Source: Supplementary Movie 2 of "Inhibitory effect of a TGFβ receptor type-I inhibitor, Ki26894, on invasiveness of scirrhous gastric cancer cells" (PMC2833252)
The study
The authors grow human gastric cancer cell lines, two from scirrhous (diffusely infiltrating) and two from non-scirrhous carcinomas, and test how the growth factor TGF-β1 and Ki26894, a small-molecule inhibitor of the TGF-β type I receptor kinase, affect cell shape, migration, invasion and signalling.

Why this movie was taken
It is the control of a pair of films of OCUM-12 cells, a line derived from a scirrhous gastric carcinoma. According to the text, this one shows cells without added TGF-β1; its partner, Movie 1, shows cells with TGF-β1. The full legend was not available, so the identification rests on the movie number and the text. It is a single greyscale transmitted-light field of living cells in culture, with no fluorescent marker and no printed labels, clock or scale bar. The file has 80 frames; frame interval, total duration and magnification are not given, nor is the exact medium used for filming.

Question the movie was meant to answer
How do OCUM-12 cells look and move over time without added TGF-β1, as a baseline for comparison with treated cells?

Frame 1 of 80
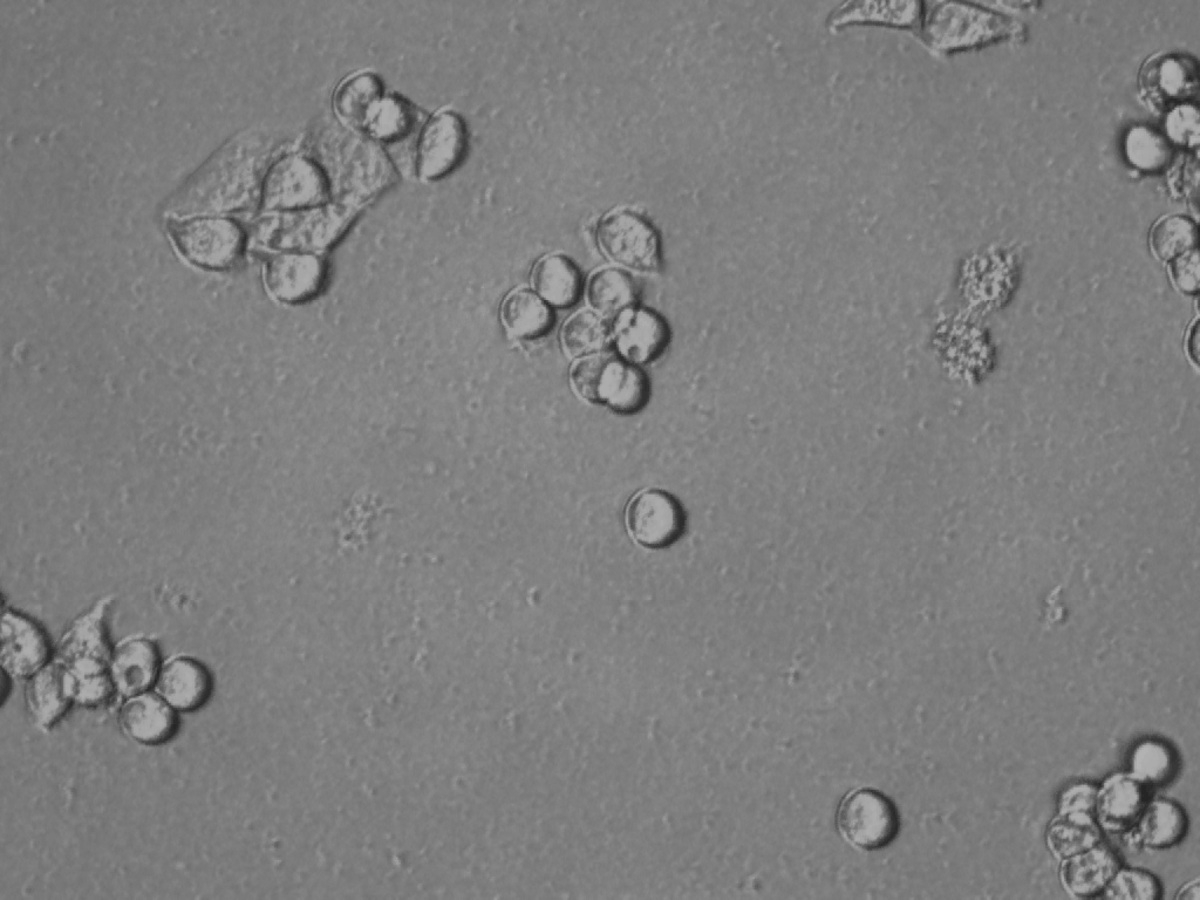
These OCUM-12 cells come from a scirrhous gastric carcinoma, a cancer that infiltrates the stomach wall as scattered cells within fibrous stroma. The line itself was started from floating cells in the patient's ascites, and its cells are described as mostly round (PMC2833244). A carcinoma cell's shape reflects a balance: integrin adhesions and actin-driven protrusions spread it on the substrate, while cortical tension rounds it up and cell-cell adhesion holds it to its neighbours. In other epithelial and carcinoma cells, TGF-β1 binding lets the type II receptor activate the type I receptor kinase, which phosphorylates Smad2/3 and can shift this balance toward loosened junctions, elongation and migration. Here no TGF-β1 is added, so the film probes baseline behaviour, although some signalling may remain: medium from OCUM-12 cells activates fibroblasts partly through TGF-β (PMC3185946), and serum may add more.

The culture is sparse and mixed in shape. Most cells are round with smooth outlines, touching in small clusters or sitting alone, which fits the line's usual form and suggests weak substrate adhesion and little polarity. A minority are well attached: one island contains thin, broadly spread cells with rounder cells on or against them, and a few cells elsewhere are angular or tapered. Some round cells could also be in mitosis, newly plated or stressed. The isolated granular patches are probably remains of dead cells. Whether the clusters reflect true adhesion, and whether any cell migrates, needs later frames.

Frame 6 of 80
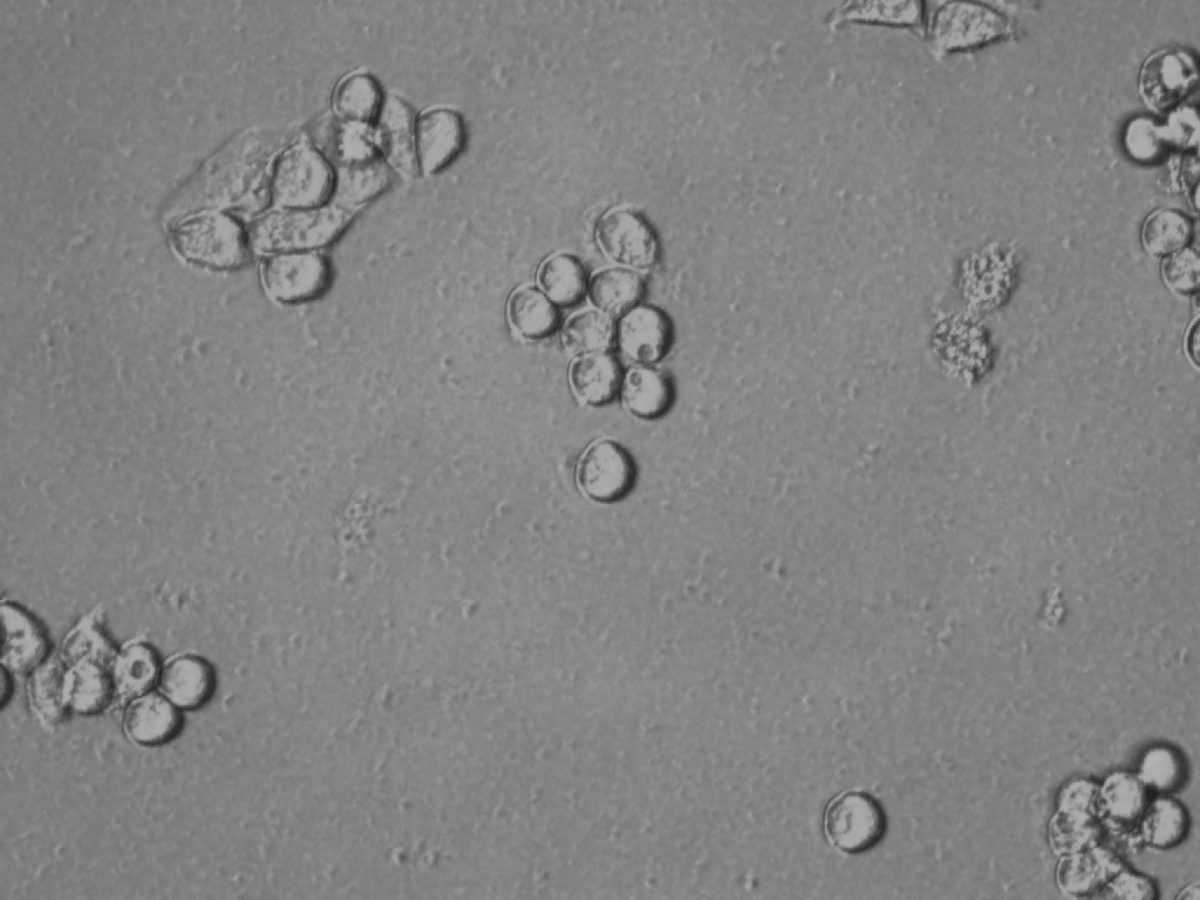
Without added TGF-β1, these cells are not static: one solitary round cell travels slightly more than its own diameter, first sideways and then, after a turn, toward the central cluster. The debris patches stay put, so this is not stage drift, and the change of direction, with the other lone cell shifting only slightly, argues against uniform flow. The mover stays round with no obvious broad lamellipodium. It may be crawling on weak, short-lived adhesions driven by cortical contraction, though passive rolling of a loosely attached cell remains possible.

The central cluster keeps its eight cells while they rearrange. Two that overlapped now sit side by side, and the upper cell loses its pointed edge. This suggests contacts that hold neighbours together yet let them slide, which supports real but pliable cell-cell adhesion. In the spread island, a small, rough-surfaced cell shifts over its flattened neighbours, which remain anchored, and a central cell becomes teardrop-shaped. No cell visibly scatters from a group.

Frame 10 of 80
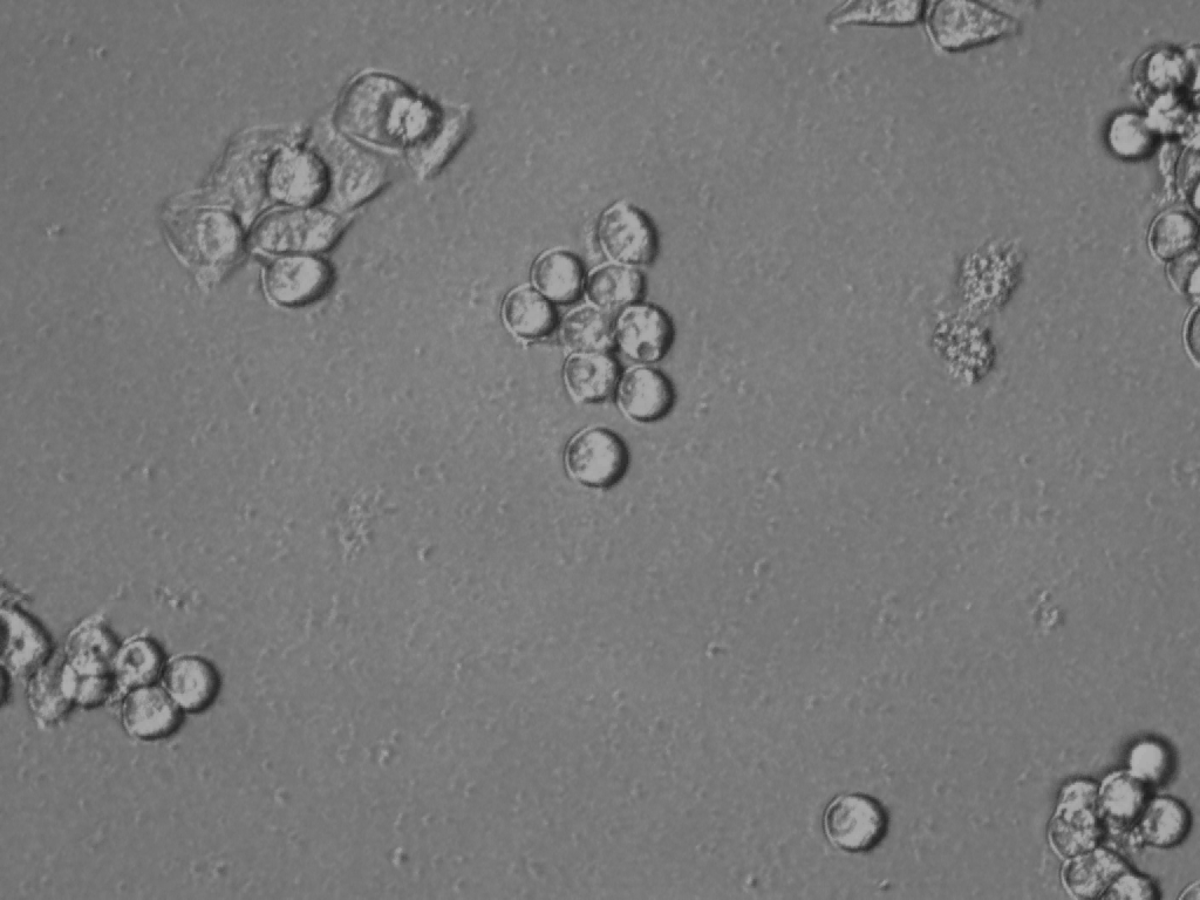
Within the spread island, the cells switch between flat and rounded states without added TGF-β1, so roundness here is partly a reversible state and not only a fixed cell type. The rounded cell at the outer end of the island flattens within about a frame into a thin sheet with a ragged margin, then an angular one. The cell at the opposite end also thins, leaving its central body, probably the nuclear region, inside a broad skirt, and the topmost cell enlarges. This probably reflects actin-driven protrusion and new integrin adhesions. Meanwhile the teardrop-shaped central cell draws in and rounds, keeping a small tip, as cortical tension wins over adhesion; early mitosis is possible but unproven.

The small rough-surfaced cell moves outward over its neighbours, mostly in one step. It may be loosely attached and carried by them, or blebbing, perhaps dying. The eight-cell cluster barely rearranges, and the lone cell below edges closer but still makes no contact. No cell leaves a group.

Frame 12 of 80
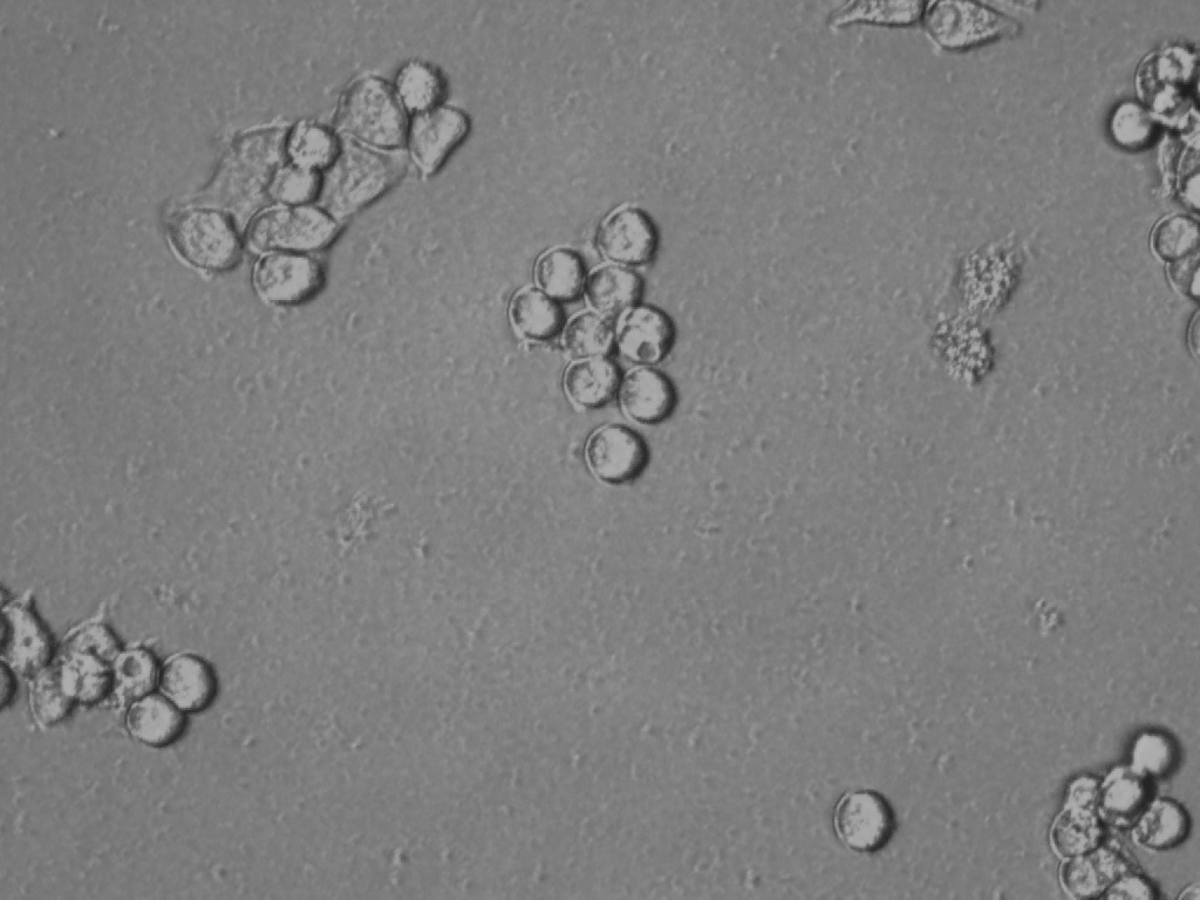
The teardrop-shaped cell that rounded up in the spread island has now almost certainly divided. Within one frame it is replaced by two smaller round cells pressed together, each about four-fifths of its diameter, as expected if its volume was halved. This supports the earlier suggestion of mitosis: its rounding was probably mitotic, with the actomyosin cortex stiffening before a contractile ring split the cell. The furrow itself falls between frames, and no chromosomes are resolved. The daughters remain round and in contact, not yet respread, so these cells proliferate without added TGF-β1.

Elsewhere in the island, the flattened cells at both ends draw in their thin margins and become thicker and more compact, so their spreading was short-lived, probably because contractility outpaced new adhesion. The rough-surfaced cell slides off its neighbour to the outer edge but stays in contact. The lone round cell moves nearer the eight-cell cluster, leaving only a narrow gap.

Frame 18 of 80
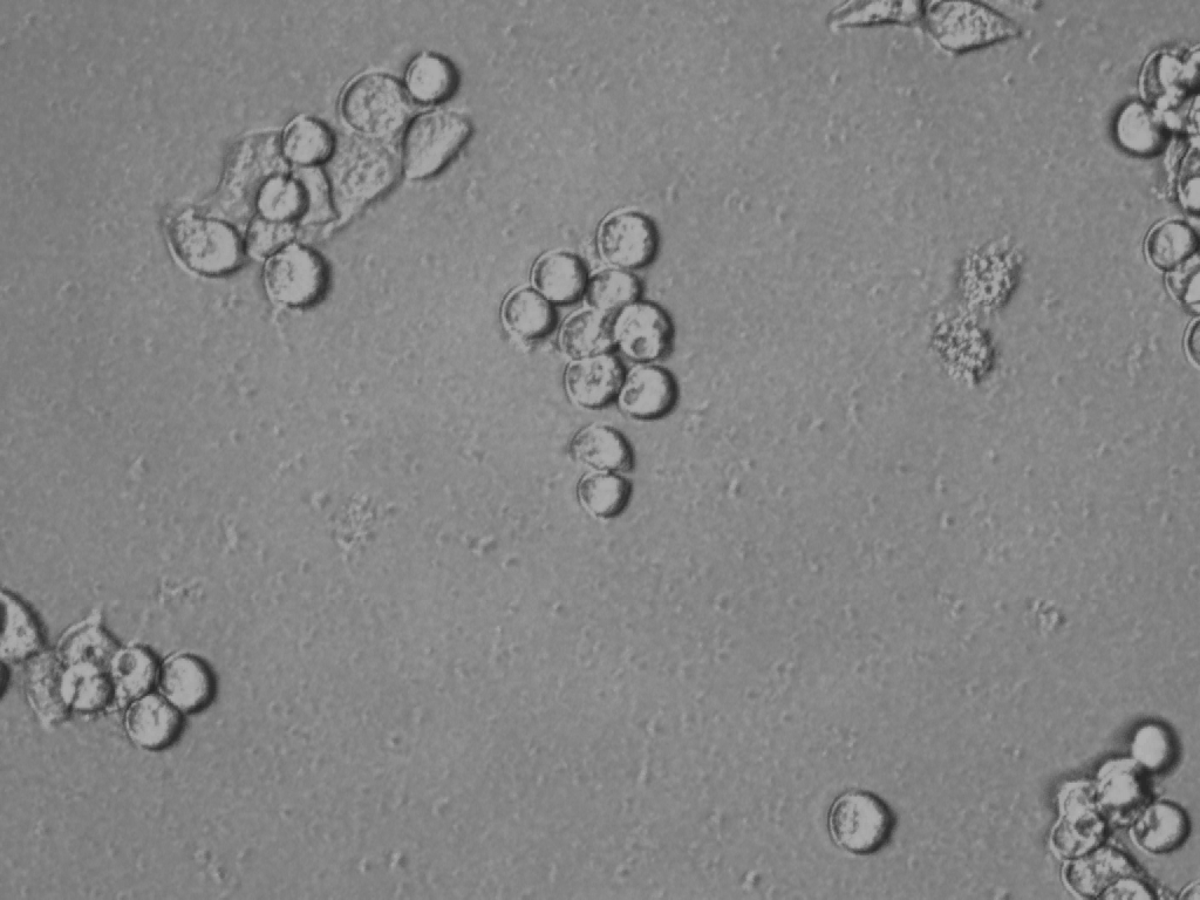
Proliferation continues without added TGF-β1. The lone round cell below the eight-cell cluster stays single until the last frame, then appears as two touching daughters, each about four-fifths of its diameter. Because it travelled and divided while round, cells in this culture can apparently complete the cycle without spreading widely.

A second division probably occurs in the island: the lens-shaped cell rounds up over a frame or two, as in mitotic entry, and is then replaced by two smaller bodies. One stays round while the other soon becomes flatter and angular. At about the same time, the lower daughter of the earlier division seems to spread into a thin sheet while its sister stays round. Sisters therefore appear to rebuild integrin adhesions at different speeds, perhaps because neighbours leave them unequal access to substrate.

The rough-surfaced cell is now smooth, which weakens my suggestion that it was dying and fits reversible blebbing. The eight-cell cluster stays together, with a narrow gap to the new pair, and no cell scatters.

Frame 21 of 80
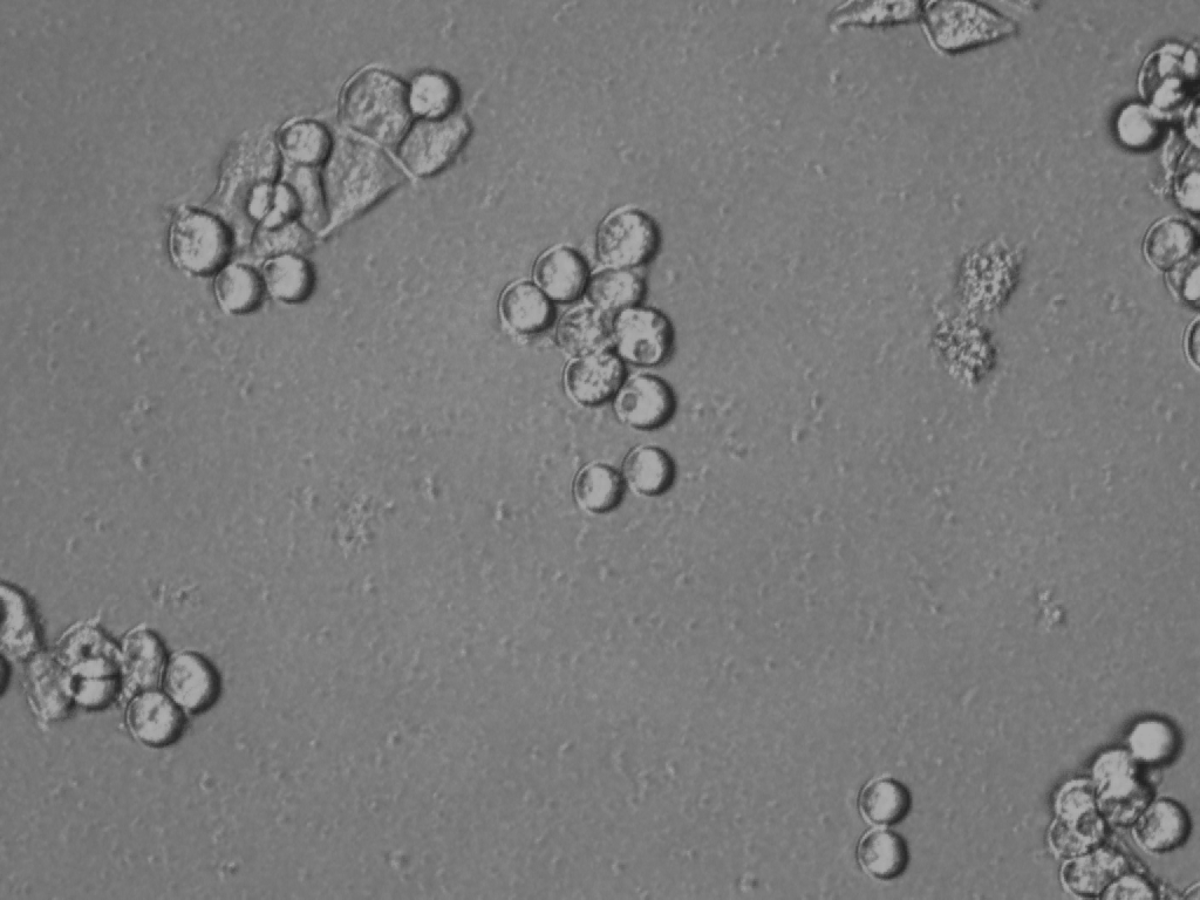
Two more OCUM-12 cells divide without added TGF-β1, both in the same frame step, so proliferation is a steady part of this baseline. The solitary round cell far from any group and the large round cell on the island's lower edge are each replaced by two smaller cells. The isolated pair is at first irregular in outline, then smooth a frame later, probably because cortical blebbing around cytokinesis subsides. The island mother kept a fine tail toward the bare substrate, possibly a retraction fibre left by a once-spread cell. Dividing alone shows that neighbour contact is not required.

The pair born below the eight-cell cluster swings through roughly 70 degrees, its daughters still touching or nearly so, and ends no farther from the cluster than it began. Weak substrate adhesion would allow such pivoting in place.

In the island, flat central cells stay spread and meet their neighbours along a sharper, straighter border, perhaps a tensed junction or overlapping margins. The cell at one end rounds up, which could precede mitosis.

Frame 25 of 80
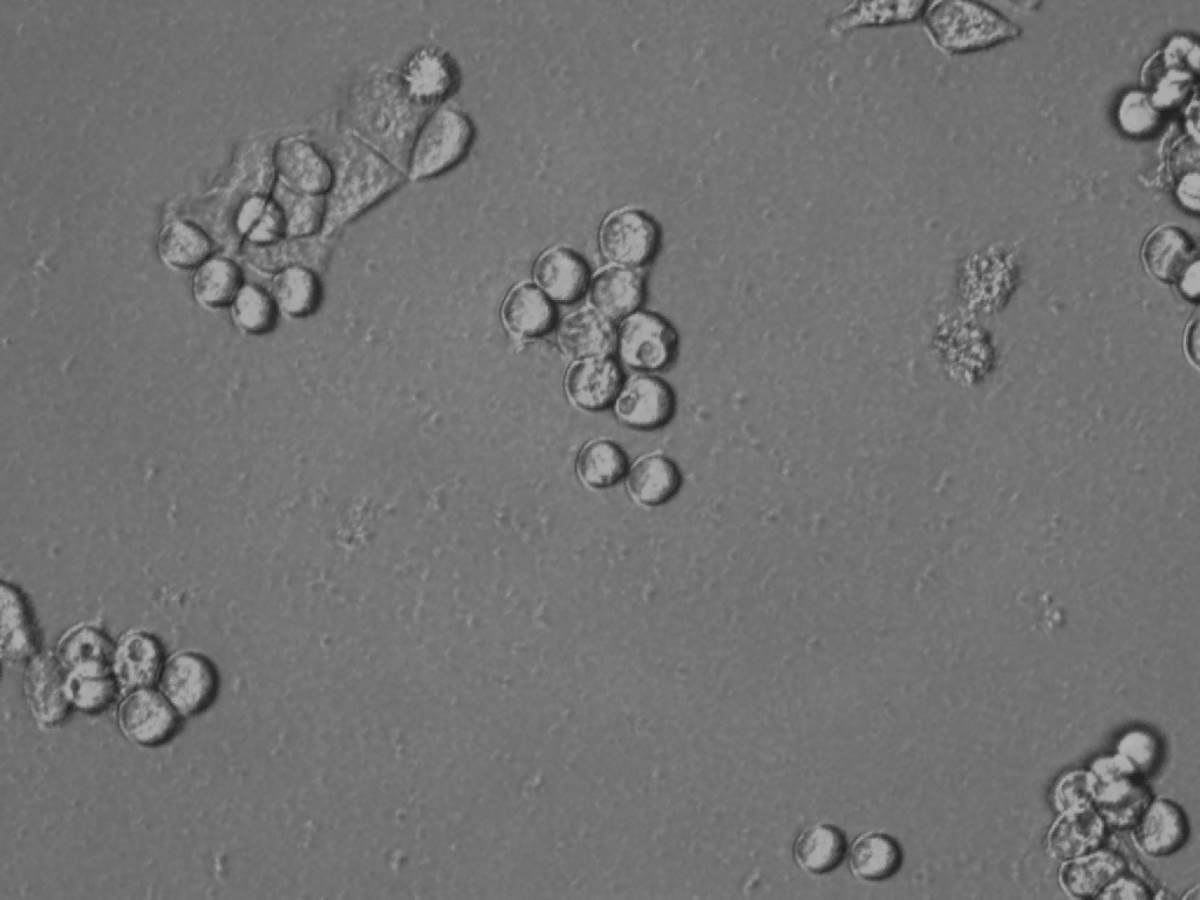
The rounding at the island's end did precede mitosis: in the very next frame two smaller touching cells replace that large cell, giving another division without added TGF-β1. One daughter later becomes angular while its sister stays round, again suggesting sisters re-form adhesions at different rates.

At the island's other end, shape changes run in opposite directions. The large, thicker cell flattens into a thin, granular sheet, while its flat, angular neighbour draws in to a thick teardrop, still tapering to the shared corner. Contraction of one may pull on or free substrate for the other, but independent switching is equally possible. The small cell beside them turns rough again, consistent with reversible blebbing, though its repeated return keeps cell stress or early death open.

One daughter below the eight-cell cluster blebs for a single frame, then smooths. The isolated pair pivots nearly a right angle and drifts almost one diameter while its sisters stay close together, suggesting cell-cell attachment stronger than grip on the substrate. The cluster stays cohesive, and no cell scatters.

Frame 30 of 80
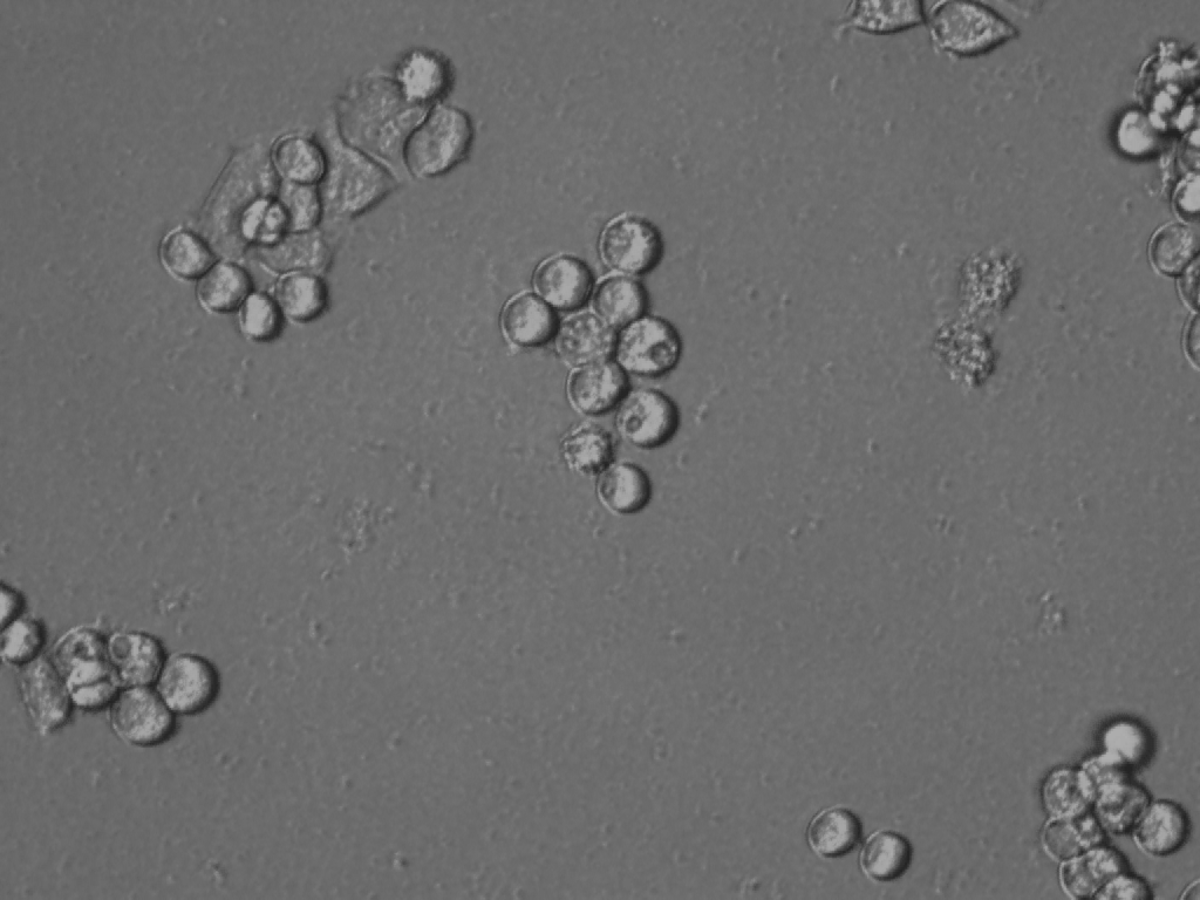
Without added TGF-β1, the daughter pair born below the eight-cell cluster makes a tentative approach to it. The sisters pivot, still touching, until one meets or nearly meets the cluster's lowest cells while the other trails beneath. That daughter was nearly smooth a frame earlier and arrives covered in blebs, so local detachment of membrane from cortex may accompany its movement, though stress could also cause it. Whether cadherins secure the contact cannot be judged yet, and one approach does not show that cells here tend to join groups.

In the lower left group, the elongated cell at the field's edge rounds over two or three frames and is then replaced by two smaller bodies, most likely another mitosis.

In the island, the thick teardrop cell briefly spreads a ragged margin, then draws it in and loses its tapered point at the shared corner; its border with the flat neighbour bows into a curve, suggesting that tension there has changed. In the group at the opposite edge of the field, one cell becomes coarsely lobed, consistent with vigorous blebbing and possibly early apoptosis.

